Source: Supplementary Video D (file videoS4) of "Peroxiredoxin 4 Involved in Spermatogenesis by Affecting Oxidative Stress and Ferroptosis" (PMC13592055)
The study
The authors made male mice lacking Prdx4, an X-linked gene for an antioxidant enzyme anchored in the endoplasmic reticulum, and compared their testes and sperm with wild type at several ages and after testicular heating.

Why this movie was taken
It is one of four recordings for computer-assisted sperm analysis (CASA): wild type and Prdx4-/y, each control or heat-stressed. By file order this should be Prdx4-/y after heat stress; the file's own caption does not say so. Mice were 9 weeks old; heat stress was a 43°C water bath on both testes, 15 min a day for 3 days (controls 25°C). The cauda epididymis was minced in HTF medium at 37°C for 5 min to release spermatozoa. Single panel, greyscale, no fluorescent marker described; small red marks on some objects are not explained. Frame interval and scale are not given.

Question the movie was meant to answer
How many spermatozoa are present in this sample, do they move, and if so, how?

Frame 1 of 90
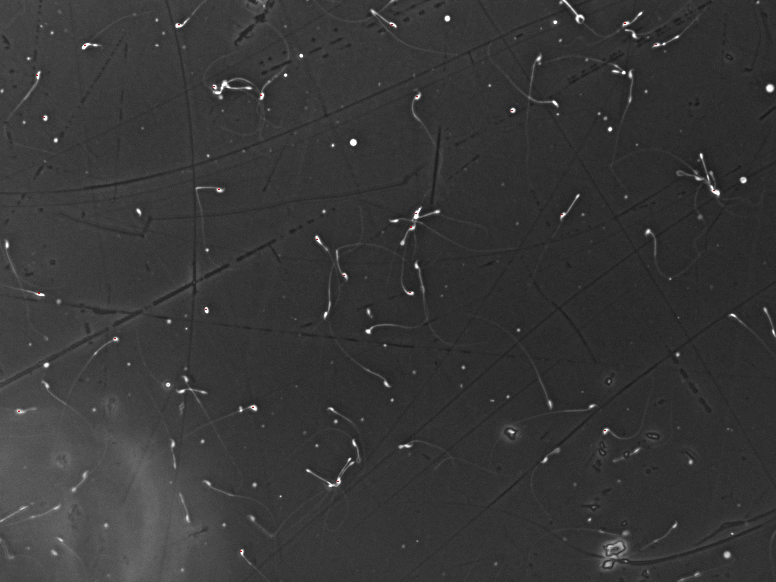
These are mature mouse spermatozoa released from the cauda epididymis. Each has a compact head carrying the DNA and acrosome, a midpiece wrapped in mitochondria, and a long, thin principal piece. Normally, once in medium at 37°C, dynein motors slide the axoneme's microtubules using ATP, bending waves run down the flagellum, and the cell swims. Prdx4 uses peroxide to help form disulfide bonds in the endoplasmic reticulum of developing germ cells. Its loss, with heat known to kill spermatocytes and spermatids through oxidative stress, could reduce both the number and the quality of sperm; the recording tests how many remain and whether they beat.

Some sixty sperm lie scattered here, probably a sparse sample, although dilution is not given. Many have a head and long tail, so flagella were assembled. Others look abnormal: one tail turns at a right angle where the thick midpiece meets the thin principal piece, one near the upper left looks folded into a short bright body with only a faint tail behind it, several heads show no visible tail, and a few sperm are tangled together. Small round bodies among them may be shed cytoplasmic droplets or debris. The marks on some heads are probably CASA detections. One frame cannot show motility: a curved flagellum may be beating or simply stiff.

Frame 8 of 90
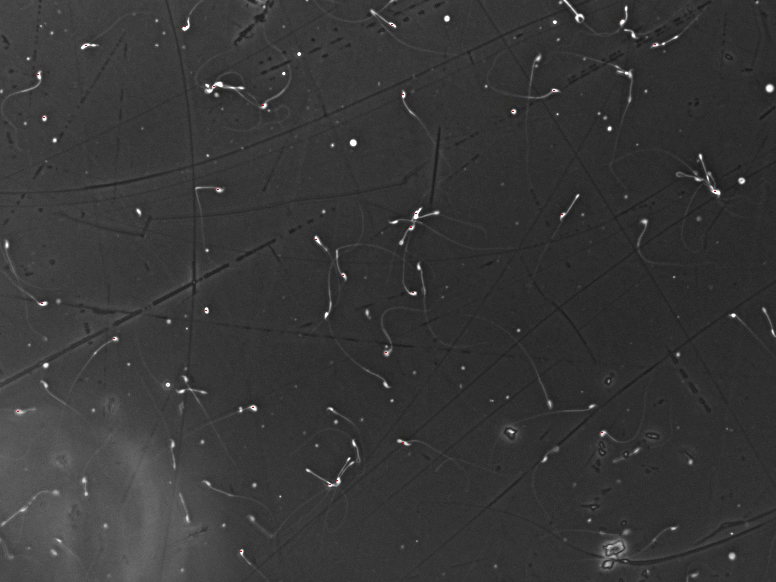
A minority of these sperm, at least a dozen, have working axonemes; most do not visibly beat. In the active cells, dynein-driven sliding must be bending the flagellum. One sperm near the centre sweeps its head through an arc over several frames as its tail goes from a shallow curve to a deep hook, and another near the top middle straightens its curved midpiece, then begins to bend it the other way. A sperm beside the upper tangle also swings its head while its tail re-curves.

These frames span only about one beat, so the swing of each head is larger than any progress it makes. Averaged over the swing, several heads have moved about one head length, and the one near the centre two to three, so some propulsion is likely. It is too early to call the motility progressive or non-progressive.

The sperm with the right-angled tail and the star-shaped cluster keep their shape, so those flagella are inactive or stiff. Energy failure, axonemal damage or death could each explain this; the movie cannot separate them.

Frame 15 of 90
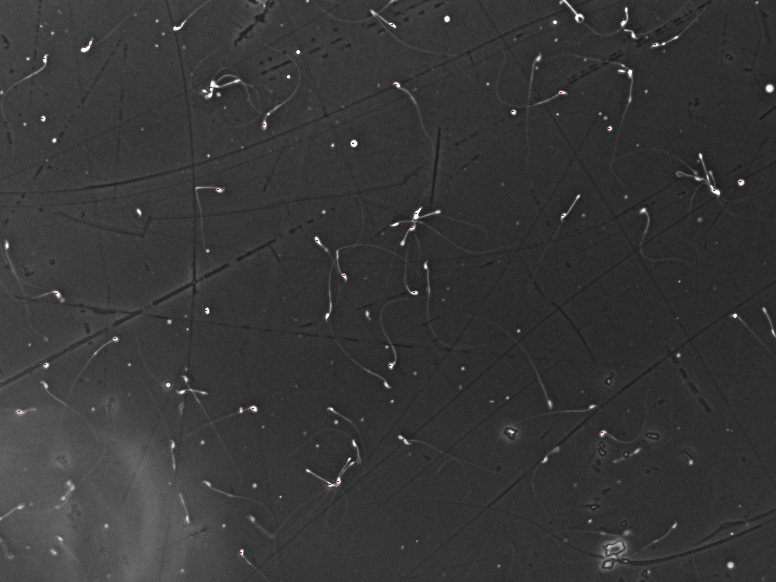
The active sperm are cycling their flagella repeatedly, and their heads now gain ground: this motility is progressive in several cells.

The sperm just below centre straightens its hooked tail and hooks it again on the same side, about six frames later, then begins to bend the other way. Rhythmic reversal implies that dynein activity is still switching between opposite sides of the axoneme, with ATP available. Compared at similar beat phases, its head has advanced roughly one or two head lengths. The top-middle sperm gains about one while its midpiece bends one way, then the other, and the one beside the upper tangle noses forward by nearly two. The left-edge sperm reaches a small round body lying in its path. Immobile neighbours hold position, so fluid drift does not explain this.

A gain of about one head length per beat is not evidence of weakness: swimmers in the study's other three recordings cover similar distances per frame. The right-angled sperm and star-shaped cluster remain rigid, as do most others, so motile cells are still a minority.

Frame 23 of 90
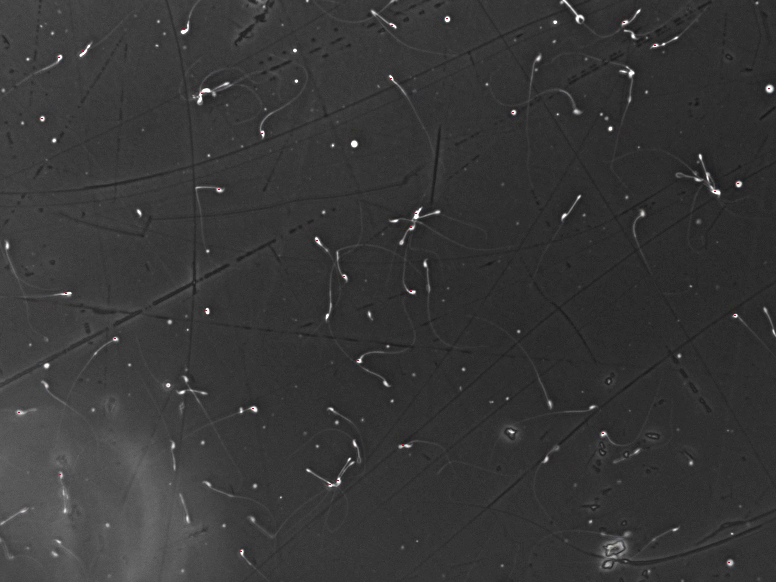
The motile sperm keep beating, and their wide head swings conceal steady forward travel. The sperm below centre straightens its flagellum, then pulls it into a deep hook that sweeps the head about four head lengths sideways; averaged over the swing, it still moves on by about three. The one beside the upper tangle straightens and hooks slightly earlier, so each axoneme keeps its own rhythm, and it ends about one head length farther on. So deep a bend could mean uneven dynein activity around the axoneme, which raised flagellar calcium can cause in other mouse sperm, but one hook cannot show a lasting bias.

More cells are clearly active. One in the upper right swings its head, arches its midpiece and turns onto a new course. The left-edge sperm straightens and pushes a small round body nearly one head length ahead of it, direct evidence of thrust. In the lower left, two sperm meet and cross. The upper tangle's heads shift by more than a head length and its loops re-curve, so at least one live flagellum is probably moving it. The right-angled sperm and the star-shaped cluster remain rigid, as do most others.

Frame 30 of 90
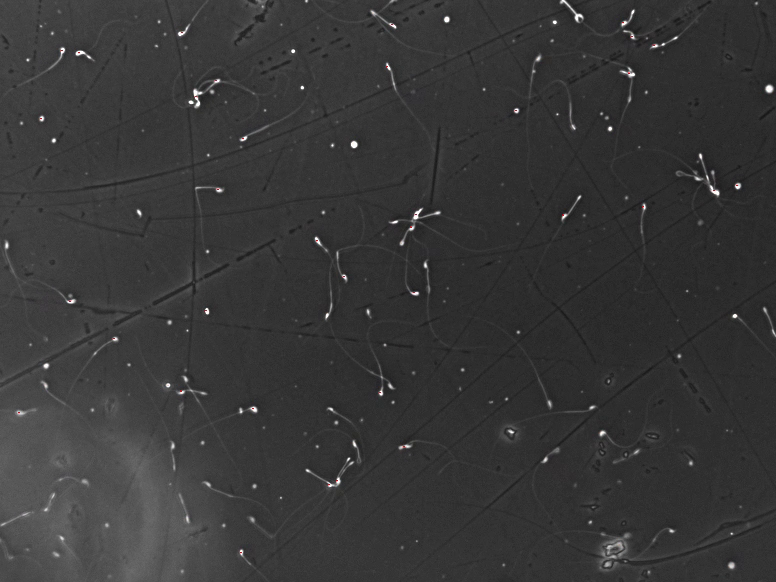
The active sperm keep passing bends down their flagella. The sperm below centre straightens its deep hook, then bends its front part the opposite way while the older bend persists nearer the tail, making an S. Bending on both sides argues against a fixed one-sided beat, and the bends probably travel tailward. The cell may switch dynein activity from side to side or roll about its long axis between beats, as many mouse sperm do (PMC4354980); these views cannot separate the two. The head swings right across the path, yet the averaged path advances about three head lengths.

The sperm beside the upper tangle returns to a similar shape after about six frames, its head a little over one head length ahead, so its beat is regular and propulsive. The tangle itself turns slowly, its heads displaced and its straight midpiece tilting.

Near the upper left a sperm bends sharply behind its head, and in the lower left the two crossing sperm begin to separate, one of them arching its flagellum. Perhaps fifteen or more are active, still a minority. The right-angled sperm and star-shaped cluster remain rigid.

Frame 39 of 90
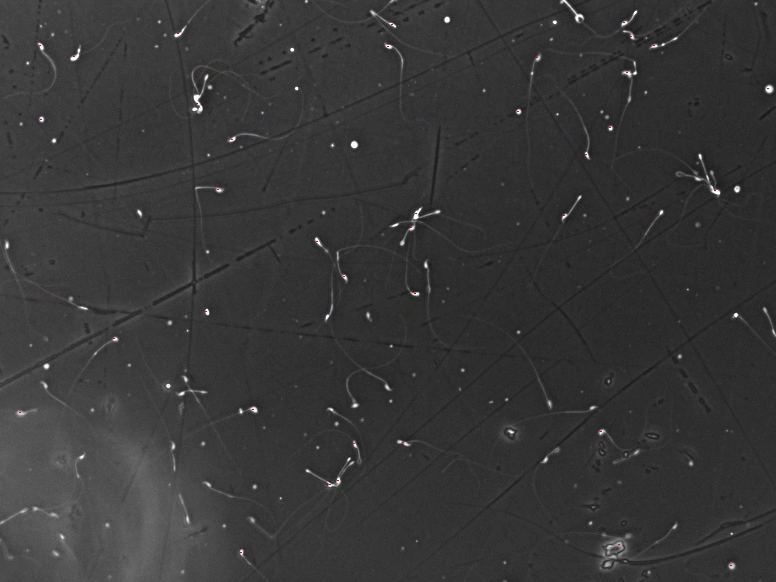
Several sperm turn their beating into head-first travel. The top-middle sperm bends a nearly straight flagellum into a curve and moves about two head lengths forward. The bending sperm near the upper left gains about one, and the one near the left edge noses past the small body it had been pushing, which now barely shifts.

The sperm beside the upper tangle still cycles in about six frames and gains a little more than one head length, so its dynein switching is regular. The one below centre swings its head to one side, re-forms a deep hook and straightens again; its swings straddle a straight path along which it advances about three head lengths.

In the upper tangle, one midpiece leans over and straightens at a similar pace, evidence of a live flagellum there. Entanglement does not stop its work from moving cells: the straight midpiece beside it swings from slanting to nearly upright, so the whole tangle is being turned. In the lower left, the two sperm that crossed have parted and swim in opposite directions. The right-angled sperm, the star-shaped cluster and most others stay still.

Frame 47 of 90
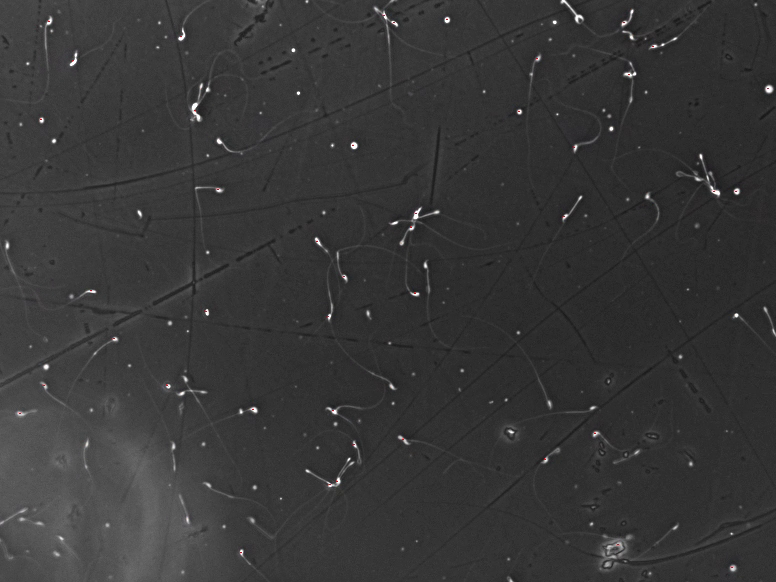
The motile sperm still reverse their bends, and most of them travel as they do so. The top-middle sperm goes about three head lengths, until it lies alongside an immobile sperm. The upper-left and left-edge sperm gain about two.

To the right of centre, the sperm that arched and turned in the upper right hooks its flagellum, straightens and hooks again in about six frames, advancing about one head length. Further right, another sperm arches, straightens and arches again; its head also moves about two head lengths along its path, so it is swimming, not just flexing in place.

Beside the upper tangle, an arched flagellum flips to the opposite curve, consistent with dynein activity changing sides, and the head gains nearly two head lengths. The sperm below centre straightens, then swings its head against a stationary neighbour while its averaged path moves on two to three head lengths. The tangle's heads shift by more than one head length and its straight midpiece is now almost upright.

The right-angled sperm and star-shaped cluster stay rigid, as do most others.

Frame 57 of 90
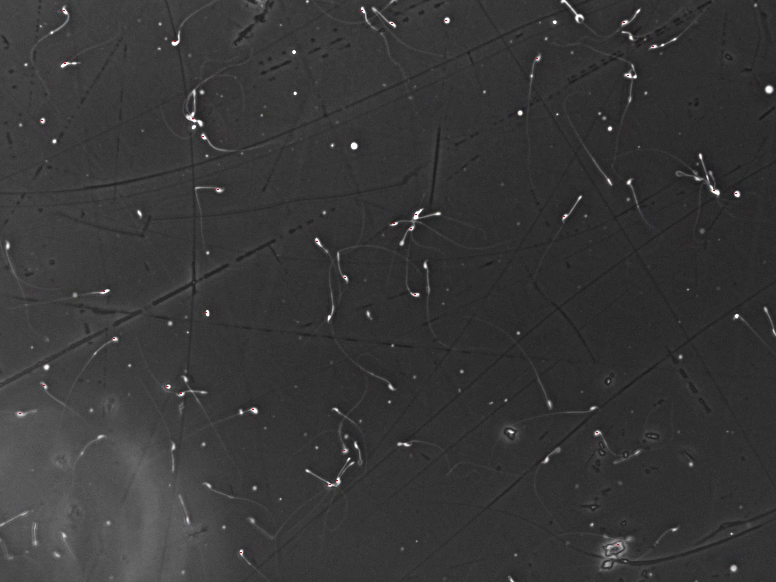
The best swimmers show clear propulsion: alternating bends drive the cell forward. The sperm right of centre that hooked earlier straightens, re-hooks and straightens again, and gains three to four head lengths between its two straight phases. Its right-hand neighbour also advances, about two head lengths between similar arches.

The sperm beside the upper tangle flips its curve each way twice, roughly five frames per beat. It gains nearly two head lengths and now lies almost against the tangle, where a midpiece keeps flexing and the heads shift toward the swimmer, so both are closing the gap. The left-edge sperm moves about one head length, and the top-middle one swings aside, then passes the immobile sperm it had reached and nears the edge of the field. The upper-left sperm turns and heads off on a new course. Below centre, the sperm beats its way in among stationary neighbours, advancing about three head lengths and displacing a small round body and an immobile head slightly, further evidence of thrust.

These remain a minority. The right-angled sperm, the star-shaped cluster and most others hold their shape, so the motile and immotile groups have stayed largely distinct.

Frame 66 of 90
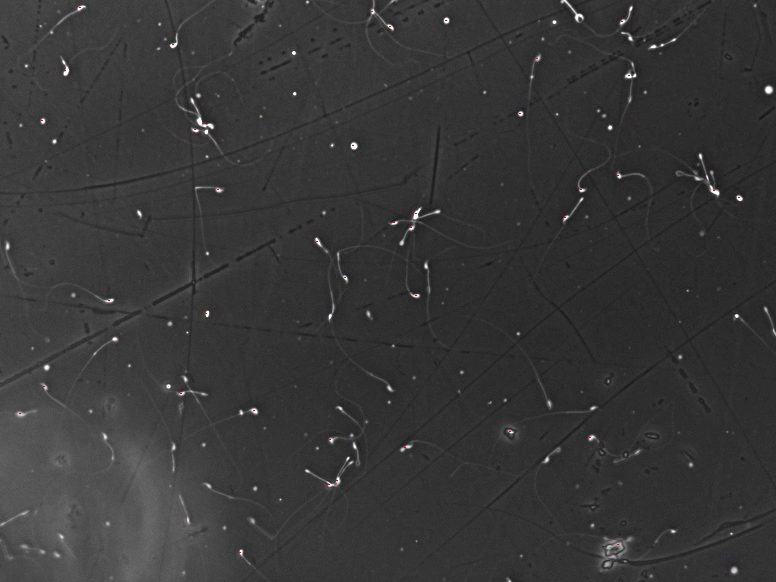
Contact with other cells is now slowing some motile sperm, although their axonemes keep working. The sperm beside the upper tangle meets the tangle's heads and gains only about one head length, less than before, while its tail still bends to alternate sides. The tangle is turning too, and its heads shift about one head length, so the two groups are pushing against each other.

The sperm right of centre swings back from its straight phase, then gains one to two head lengths between matching hooks as it closes on a stationary neighbour. Its right-hand partner, with open medium ahead, gains much the same, so contact has not yet cost the first cell much. The left-edge sperm reverses its curve and gains about one, and the lower-left arched sperm flips its arch and advances one to two, so dynein activity is still changing sides in both.

The folded, short-looking sperm in the upper left pivots through about a right angle and creeps about one head length, its faint tail still beating behind it, while a neighbour above it moves nearly two. The top-middle sperm passes out of the field, leaving only its beating tail in view. The right-angled sperm, the star-shaped cluster and most others remain immobile.

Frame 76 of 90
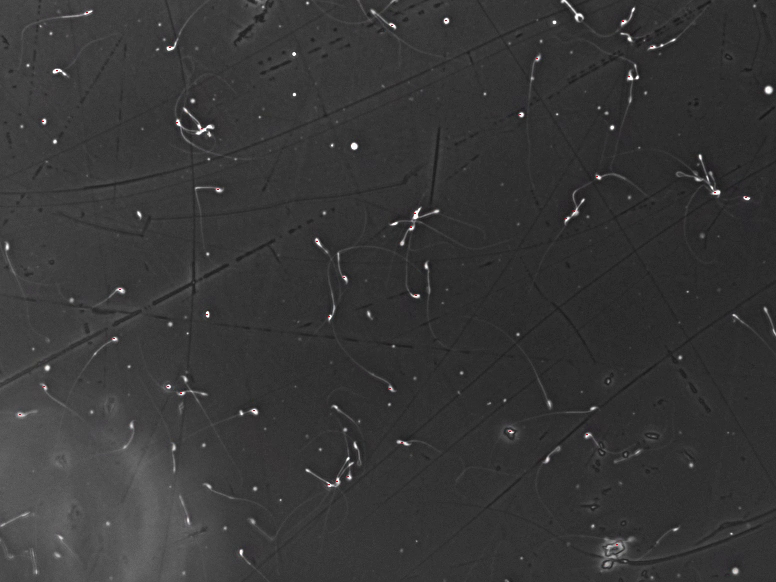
The sperm beside the upper tangle is sliding past it, so contact slows this cell but does not hold it. Its flagellum bends one way and then the other against the tangle's heads, and its head emerges on the far side about two head lengths on. It has followed a curve round the tangle, as expected of a mouse sperm with an asymmetric beat that does not roll (PMC4354980), although contact may help to guide it.

The right-hand partner of the sperm right of centre repeats nearly the same arch every five to six frames, its head about one head length further each time. Its axoneme is therefore rhythmic and propulsive. The sperm ahead of it straightens and re-hooks, now lying against its stationary neighbour after gaining about two head lengths.

The left-edge sperm gains about one head length, then hooks sharply and turns its head. The lower-left sperm swings its head about three head lengths as its arch flips, yet its averaged path carries it forward about two. Below centre, the sperm pushes on among the clustered cells, more slowly than it did in open medium.

The right-angled sperm, the star-shaped cluster and most others remain immobile.

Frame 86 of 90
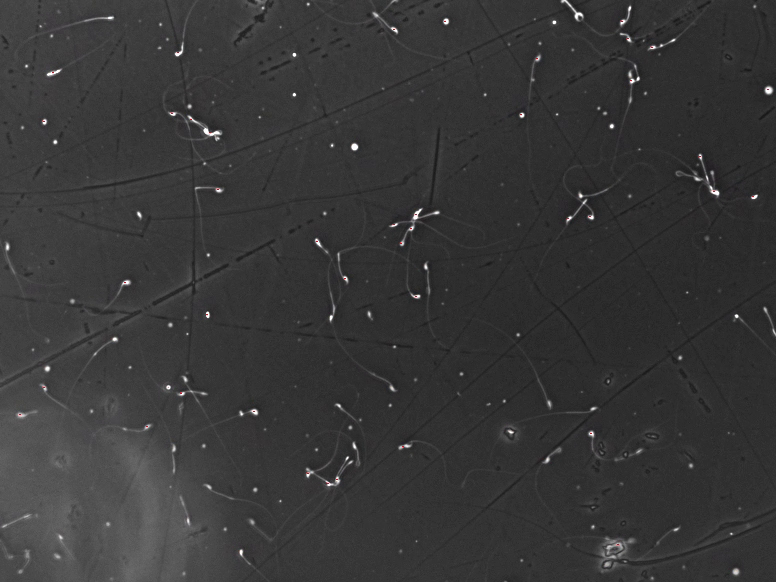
The motile sperm are still powering regular beats as the recording nears its end, and most continue to advance. The one beside the upper tangle flips its curve and returns to nearly the same shape in about seven frames, its head one to two head lengths further on. The tangle's midpiece rocks with a similar rhythm. It flexed and the tangle turned before the two touched, so it is probably still beating by itself, although its neighbour may now push it as well.

The upper-left sperm and the right-hand one of the right-of-centre pair do best, advancing two to three head lengths; the left-edge and lower-left ones gain one to two. The short-looking sperm unhooks and creeps less than one. Below centre, the flagellum swings the head from side to side but the path still moves on two to three head lengths. Right of centre, re-hooking flagella overlap their neighbour, and the leading head mostly rocks in place there.

The right-angled sperm, star-shaped cluster and most others never visibly beat. Overall, this field holds some sixty sperm, with perhaps fifteen to twenty active and about half of those progressing. Assigning that to Prdx4 loss or heat requires comparison with the other three recordings and more samples.

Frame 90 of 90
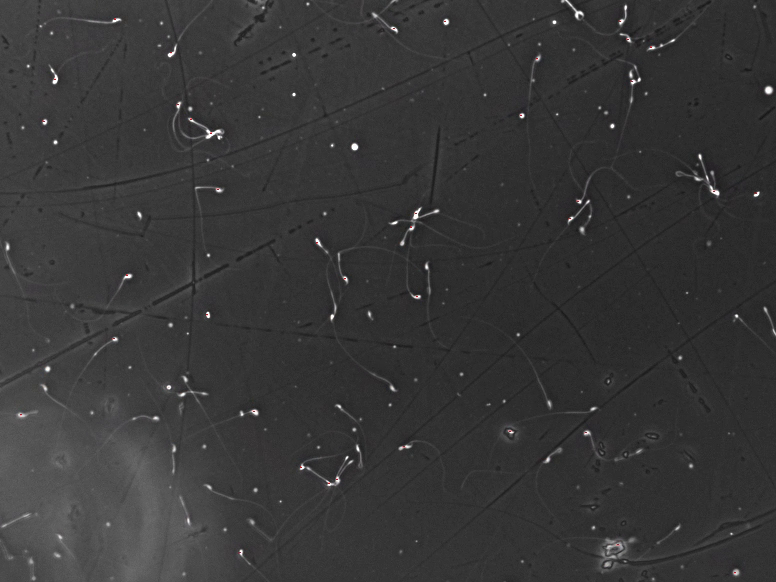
The motile sperm are still switching their bends in the last frames, so these axonemes have kept their ATP supply and dynein control to the end. At the upper tangle, two flagella lie side by side, straighten, then curve together into nested arcs. They are probably coupled by contact, but the overlap hides which one drives the other; the swimmer's head swings about one head length.

The upper-left sperm gains less than one head length as its straight flagellum becomes a shallow S. The short-looking sperm re-hooks and pivots through nearly a right angle with little travel, and the lower-left sperm flips its arch. Right of centre, a flagellum rises into a strong arch while its partner's head swings aside. These few frames cover less than one beat, so the swings say little about progress.

The right-angled sperm, star-shaped cluster and most others remain still. The sample therefore ends as it began: sparse and mostly immotile, but with a minority beating, about half of which have swum across many head lengths. Death, energy failure and axonemal defects remain possible causes of the immotility.

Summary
A mouse sperm swims when dynein, fuelled by ATP, slides microtubules on alternate sides of the axoneme and sends bends down the flagellum. About sixty sperm lie here, and most hold one shape from frame 1 to 90. A minority beat: at least a dozen by frame 8 and perhaps fifteen to twenty in all. Most repeat their beat about every five to seven frames, gaining roughly one to two head lengths each time. About nine swim progressively. Those followed for most of the movie end some nine to seventeen head lengths from where they started; the sperm below centre goes furthest, its wide head swings straddling a nearly straight path. The top-middle sperm leaves the field by about frame 66. The left-edge sperm pushes a small body (frames 15–23), and two lower-left sperm cross and part (frames 11–34). The upper tangle is also propelled: its heads move and it turns through more than a right angle, while the sperm beside it curves around, slows at contact near frame 66 and passes by frame 76. Beating persists to frame 90.

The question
Largely answered for this field. It holds roughly sixty sperm, some in tangles or clusters, but without the dilution this is not a concentration. About a quarter to a third visibly beat, and about half of those make net progress; the others pivot, flex or creep. Frame 8 compared with 1 shows the split between motile and still cells, 30 and 57 show alternating bends, and 1, 23, 47, 66 and 90 show accumulated travel. Of the study's four recordings, this one has the fewest sperm in view and the fewest moving, yet its swimmers cover about the same distance per frame as those in the others. The difference visible here is therefore in how many swim, not in how well the swimmers swim. Frame interval and scale are missing, so absolute speed is unknown; mouse sperm beating near 8.7 Hz in bicarbonate medium (PMC4354980) would fit a camera rate of roughly 50–60 frames per second. One field per group cannot show whether Prdx4 loss, heat or handling caused the immotility.

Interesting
1. Sperm divide largely into regular beaters and cells that never visibly beat, and the beaters match those in the other recordings. This may mean that damage kills or disables some cells and spares others, rather than weakening all equally. Confidence is moderate, because brief or faint beating could be missed. Viability dye, ATP measurement and demembranated sperm reactivated with ATP would separate death, energy failure and axonemal damage.

2. One immotile sperm keeps a right-angled bend, apparently where midpiece meets principal piece, throughout, and another looks folded into a short body yet still beats and creeps about five head lengths. Annulus defects in mice cause sharp or hairpin bends at that junction (PMC11648301); a retained droplet or osmotic bending could also do so. A similarly right-angled sperm appears in one of the other recordings (videoS3, by file order the unheated Prdx4-deficient sample), so heat need not be the cause. Confidence in the bend is high, in its cause low. Counting bends in all four groups, varying osmolality, and septin staining with electron microscopy would test this.

3. The sperm beside the upper tangle curves steadily from the first frames, well before contact, while the sperm below centre hooks to alternate sides and goes straight. Mouse sperm that roll each beat swim straight, and those that do not roll swim in circles (PMC4354980), so a difference in rolling could explain the two paths. Confidence is low, since roll is not resolved and contact or tail tethering could also steer the first cell. High-speed imaging of head orientation in isolated and touching sperm would test this.

